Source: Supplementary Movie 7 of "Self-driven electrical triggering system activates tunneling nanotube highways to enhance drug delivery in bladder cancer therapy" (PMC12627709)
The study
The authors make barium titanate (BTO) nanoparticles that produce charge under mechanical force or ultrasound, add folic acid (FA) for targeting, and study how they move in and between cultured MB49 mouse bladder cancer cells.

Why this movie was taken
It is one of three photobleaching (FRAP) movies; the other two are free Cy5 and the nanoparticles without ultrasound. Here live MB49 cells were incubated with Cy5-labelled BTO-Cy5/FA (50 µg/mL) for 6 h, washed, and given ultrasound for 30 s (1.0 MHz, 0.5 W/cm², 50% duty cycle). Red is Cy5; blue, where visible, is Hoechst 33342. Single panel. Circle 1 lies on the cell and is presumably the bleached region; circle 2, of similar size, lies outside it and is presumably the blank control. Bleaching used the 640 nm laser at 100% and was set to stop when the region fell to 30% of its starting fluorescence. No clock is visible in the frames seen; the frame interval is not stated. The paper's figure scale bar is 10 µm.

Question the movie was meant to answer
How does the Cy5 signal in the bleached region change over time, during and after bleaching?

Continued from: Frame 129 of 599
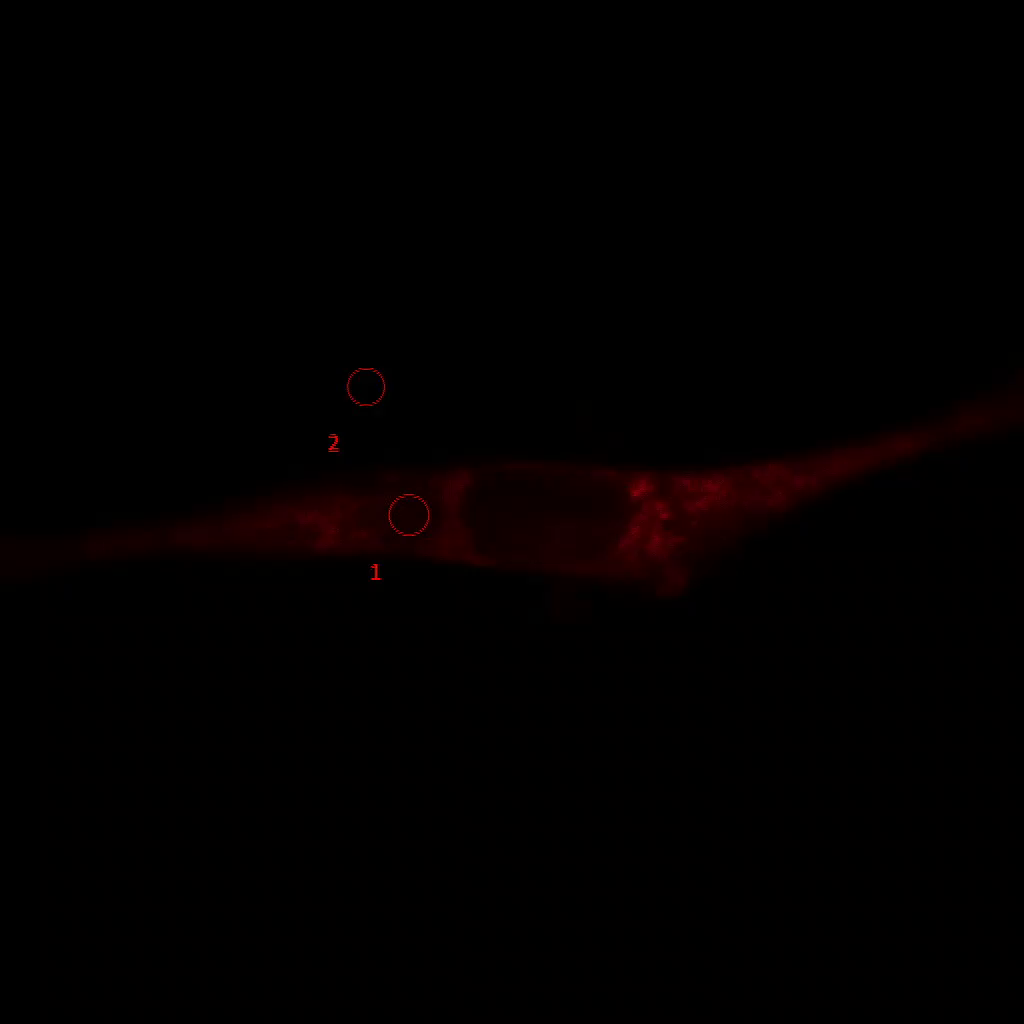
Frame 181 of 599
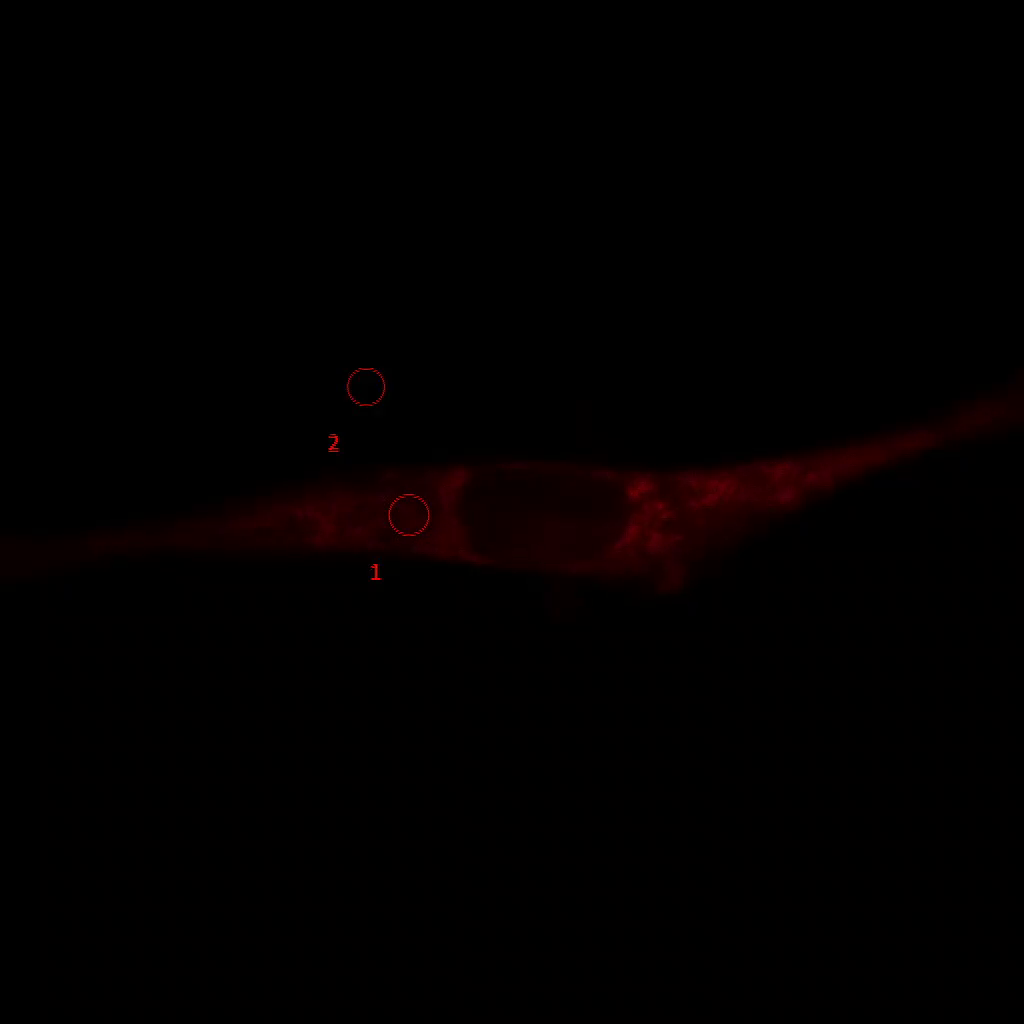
Intact Cy5 is now re-entering the bleached patch, the first sign of recovery. The patch stays flat at about 28% of its starting signal until about frame 156, then turns upward abruptly: it gains a third within some eight frames, slows, and reaches about 48% by the end. It holds an even haze close to the cytoplasm beside it. The cytoplasm around the patch, on the side of the gap and of the nucleus alike, turns upward at the same time, while the far-side clusters dim by about a tenth, so a general brightness increase cannot explain the gain.

The returning signal is smooth, with no vesicle-like spot seen travelling in. That favours a mobile pool, such as dispersed particles, small unresolved vesicles or detached dye, spreading from nearby cytoplasm. A focus change adding out-of-focus haze would be unlikely to switch on this sharply at the patch. The far-side clusters largely keep their arrangement, so that label still looks confined.

The sharp turn, together with a lowest level close to the 30% at which bleaching was set to stop, suggests that the laser switched off near frame 156. If so, the long dark phase was continued bleaching, and the slow drain of the surrounding cytoplasm was probably mobile label being destroyed as it passed through the patch. Immobile particles are then not needed to explain the missing refill.

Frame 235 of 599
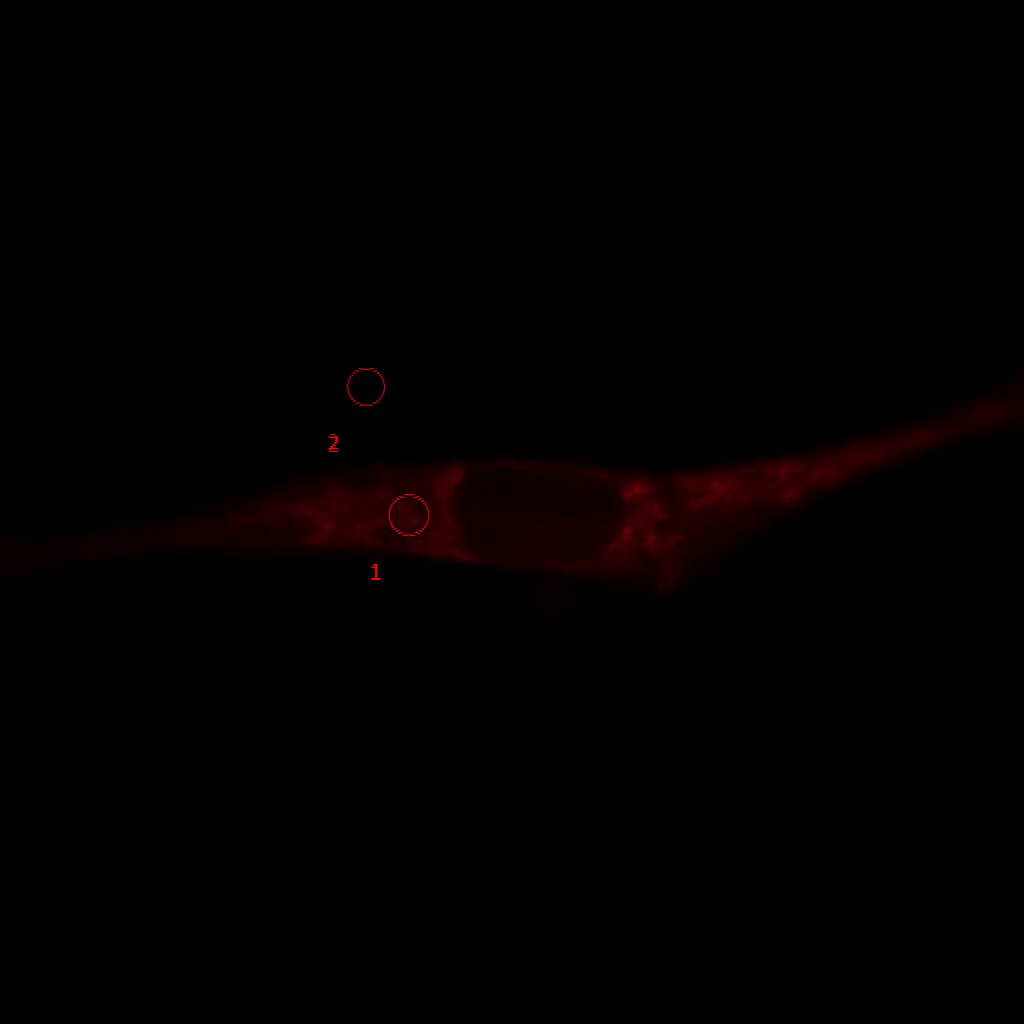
The bleached patch keeps regaining Cy5, smoothly and without a sudden jump, from about half to two thirds of its starting signal, so intact label is still moving in. From about frame 208 a faint, uneven brighter area develops inside the patch, off-centre and away from the nucleus. This adds to my last note's diffuse-pool reading, since vesicles or small particle clusters may also be arriving, although none can be followed in.

The cytoplasm around the patch rises almost as much, by more than a quarter, and the clump by about a sixth. By the end the patch has regained its original brightness relative to this immediate surround: locally the exchange has caught up, and what is still missing is missing from the whole bleached side. Across the nucleus the clusters soften and dim by nearly a tenth. Label may therefore be re-equilibrating around the nucleus, from the far side toward the drained side, but a focus tilt would produce the same opposite changes.

The nucleus and nearest far-side clusters also shift slightly toward the patch, reversing their earlier movement and perhaps pushing labelled cytoplasm closer. Those clusters keep their arrangement, so much of their label remains confined.

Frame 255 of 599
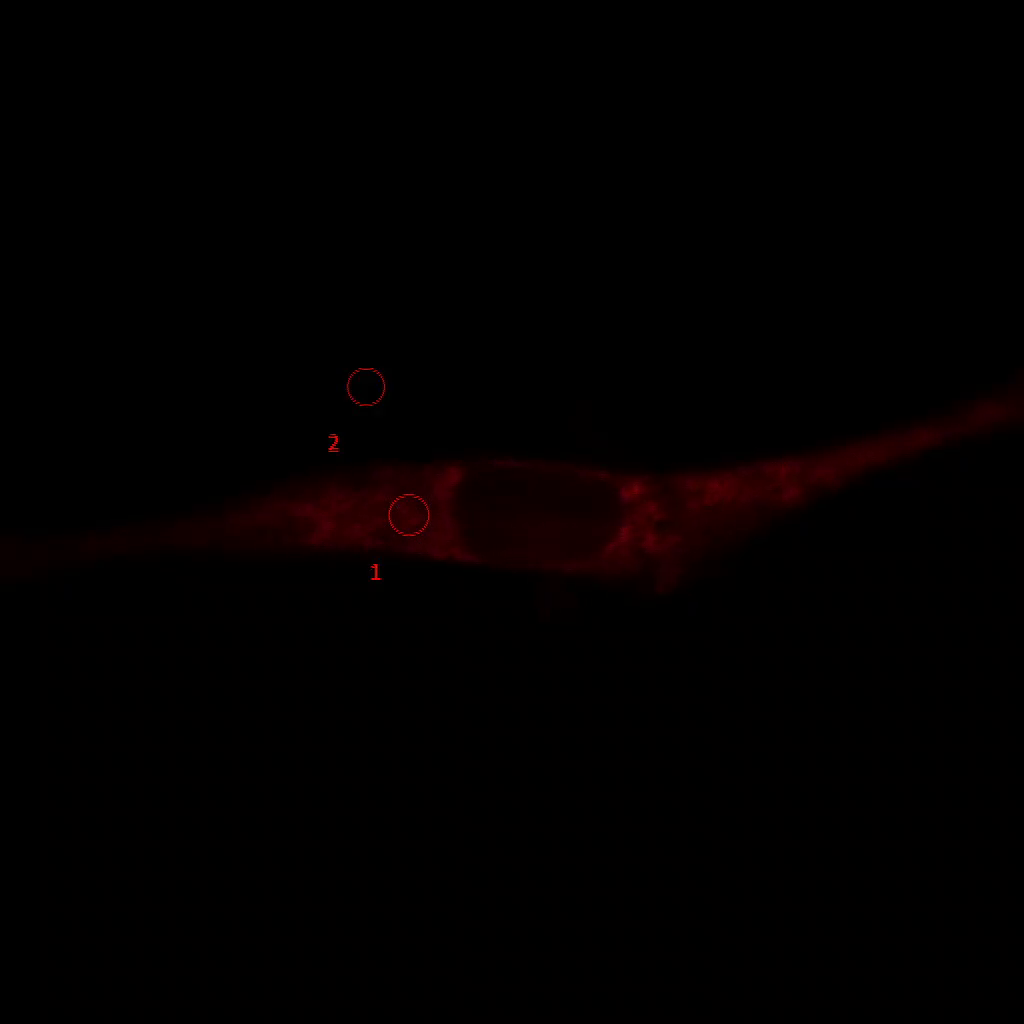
The bleached patch is still recovering Cy5, but more slowly: it gains about 5% over this interval, to about 70% of its starting signal. The cytoplasm around it rises in step, so most of the quickly exchanging label has probably already evened out locally, and further gain depends on refilling the whole bleached side. The slower rate is not a plateau.

The neighbouring clump brightens by a similar few per cent while its forked pattern stays in place, with only slightly more mottling. Labelled vesicles are therefore not seen moving toward the patch; more likely the haze around fixed structures is being topped up, although a slight focus change could also add texture.

Across the nucleus, the clusters keep their arrangement and dim slightly as they edge toward the patch, and the small label-poor pocket beside them is marginally darker. That suggests confined label losing a little signal, or again focus, rather than release in bulk. Confined clusters therefore still coexist with a probable mobile pool.

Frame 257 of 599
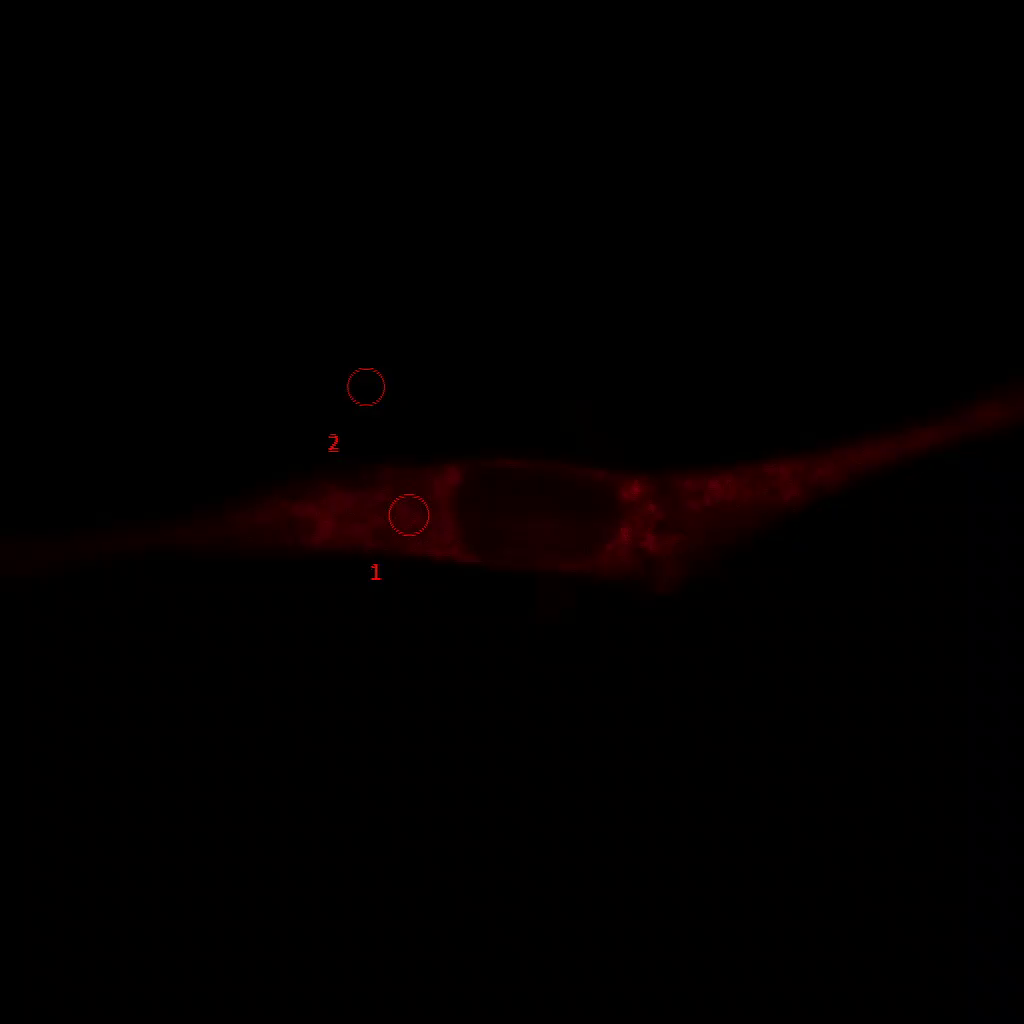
The cell shows no clear biological change here, and the bleached patch keeps its partial Cy5 recovery as a haze close to the cytoplasm around it. Because that haze survives the refreshed image, the regained signal is unlikely to be just a video artefact.

Fine texture changes across the whole cell in the single step to frame 257, too widespread and simultaneous for vesicle transport or diffusion. On the bleached side the mottled network smooths into broader patches, while the far-side clusters look more discrete but keep their arrangement, so they still appear confined. The small rise of the patch in this step, about 5%, is shared with the cytoplasm around it and should not be counted as influx.

This step comes exactly 128 frames after the one at frame 129, which points to a regular video refresh. Fine texture on either side of these two frames is therefore a poor guide to whether vesicles have moved.

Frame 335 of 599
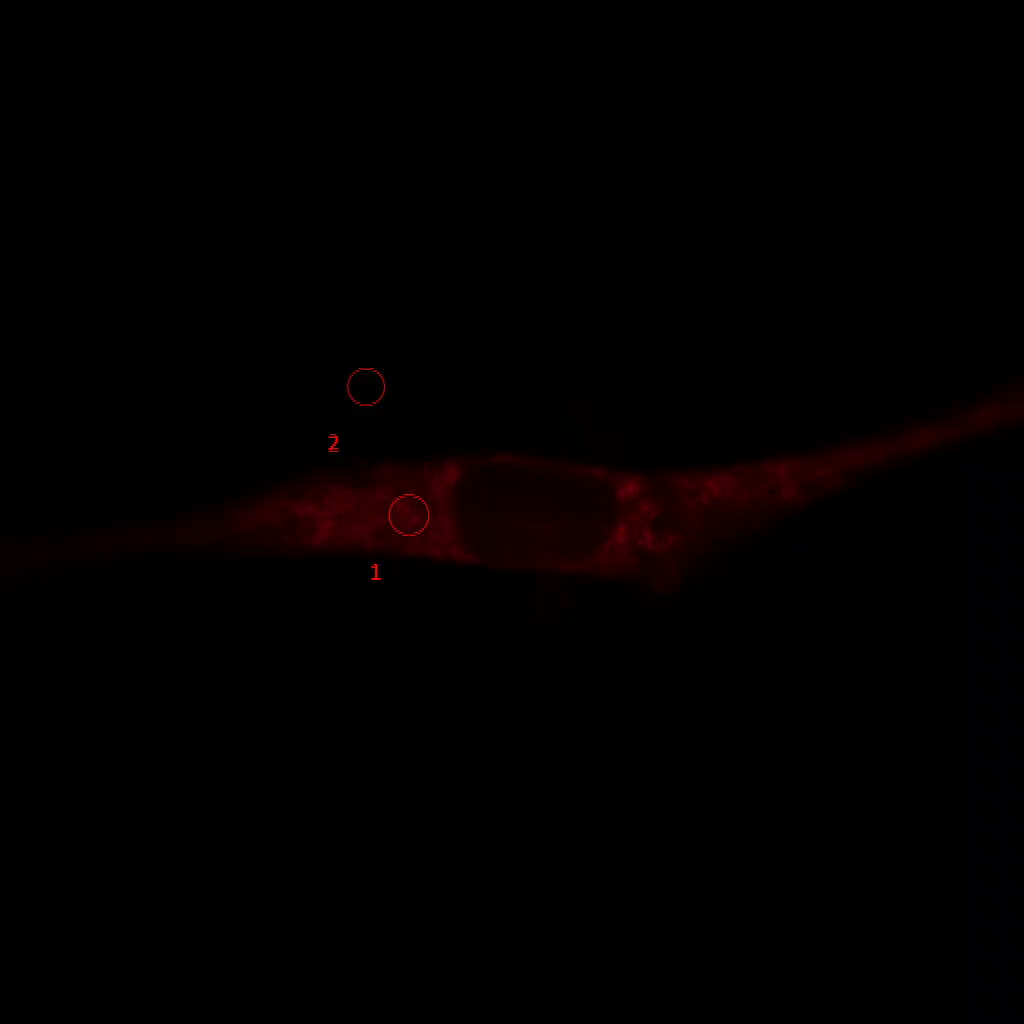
The bleached patch gains more Cy5, rising from about 73% to 82% of its starting signal, so slow influx continues. Its interior now carries a faint, mottled signal. The whole bleached side brightens with it, but by less, about 5-7%, so the patch has become slightly brighter relative to its surroundings than it was before bleaching. Labelled vesicles or particle clusters may therefore be repopulating this region along with the diffuse pool, although none can be followed into the patch. Part of the gain is shared with neighbouring cytoplasm, so a small focus change could account for that part.

Across the nucleus, the clusters keep their places but dim by about a tenth, consistent with tethered or crowded vesicles that slowly lose label. The opposite trends on the two sides keep open a slow transfer around the nucleus; fading or focus on the far side alone would not explain the patch's gain. Beside the clusters, a label-poor pocket becomes more distinct, most clearly from about frame 309. An unlabelled organelle, perhaps a vacuole, may be displacing labelled cytoplasm there or coming into focus. Recovery thus still seems to draw on a mobile fraction, while much of the label stays confined.

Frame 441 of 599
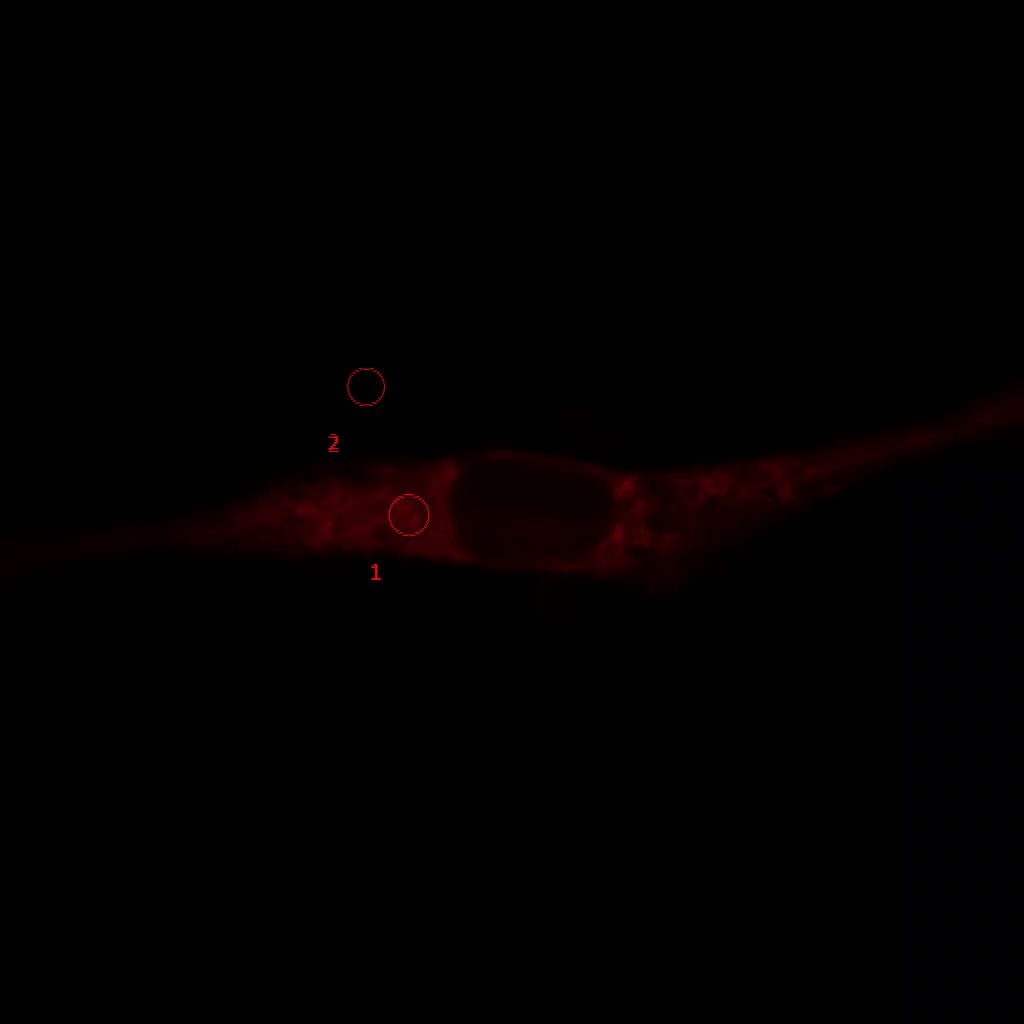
The bleached patch keeps gaining Cy5, from about 82% to 92% of its starting signal, while the cytoplasm around it has levelled off at about 80% of its own. The patch is therefore now clearly brighter than its neighbours, by more than it was before bleaching, and no longer simply follows them. Passive evening-out from dimmer cytoplasm would not easily do this. Label may be binding or collecting in compartments there, or labelled structures may have moved into the patch from beside it or from another depth; no arrival can be followed.

Across the nucleus, the perinuclear clusters dim by about a sixth, and the label curving around the label-poor pocket thins into separate spots. The pocket loses its sharp border, which weakens my idea of an expanding vacuole. Some vesicles may be losing label to the mobile pool, but slow photofading or vesicles leaving focus would look similar; part of the fine-texture change is another video refresh, at frame 385.

The nucleus and these clusters also edge slightly toward the patch, suggesting small internal movement that could carry labelled cytoplasm with it. The main clusters keep their overall order, so much of their label still seems confined.

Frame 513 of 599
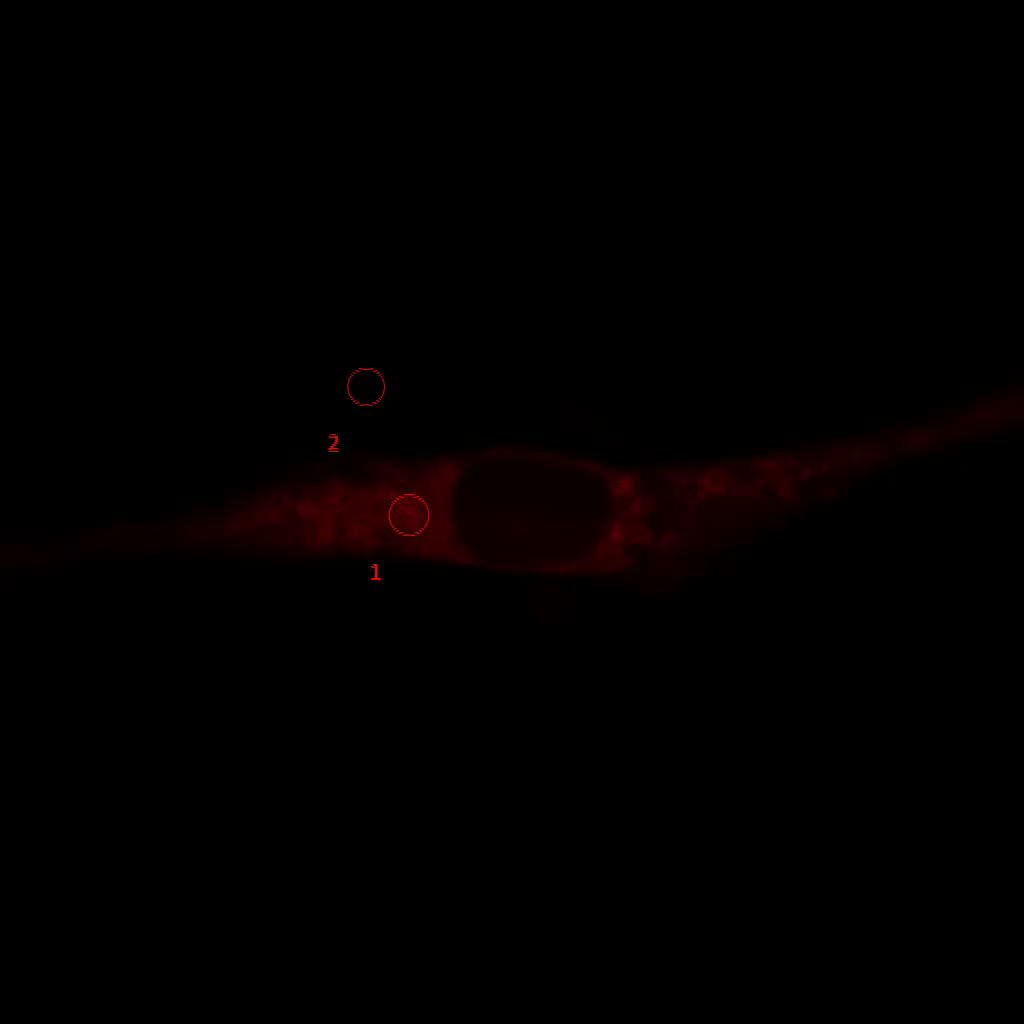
The bleached patch goes on gaining Cy5, from about 92% to essentially all of its starting signal, although the cytoplasm around it does not rise at all. Its mottled interior is now plainly brighter than the label beside it. Exchange with the surrounding cytoplasm is therefore not just evening out: label is accumulating in the patch, or labelled structures have settled there. General photofading would lower the patch, so it cannot explain this, but the gain may come from a slow shift of the cytoplasm or of focus, and it is not a measured mobile fraction. The neighbouring clump softens and dims slightly.

Across the nucleus, the clusters keep their places and spacing through frame 501, dimming by nearly a tenth. The stable arrangement weakens my last note's suggestion that vesicles there were losing label as they broke up, and again favours tethered or crowded vesicles or particle aggregates.

Between frames 501 and 513, fine texture changes on both sides of the nucleus, and one small far-side spot blurs. Because frame 513 falls on the 128-frame refresh cycle, this is not good evidence of release or transport. The nucleus and cell outline stay essentially unchanged.

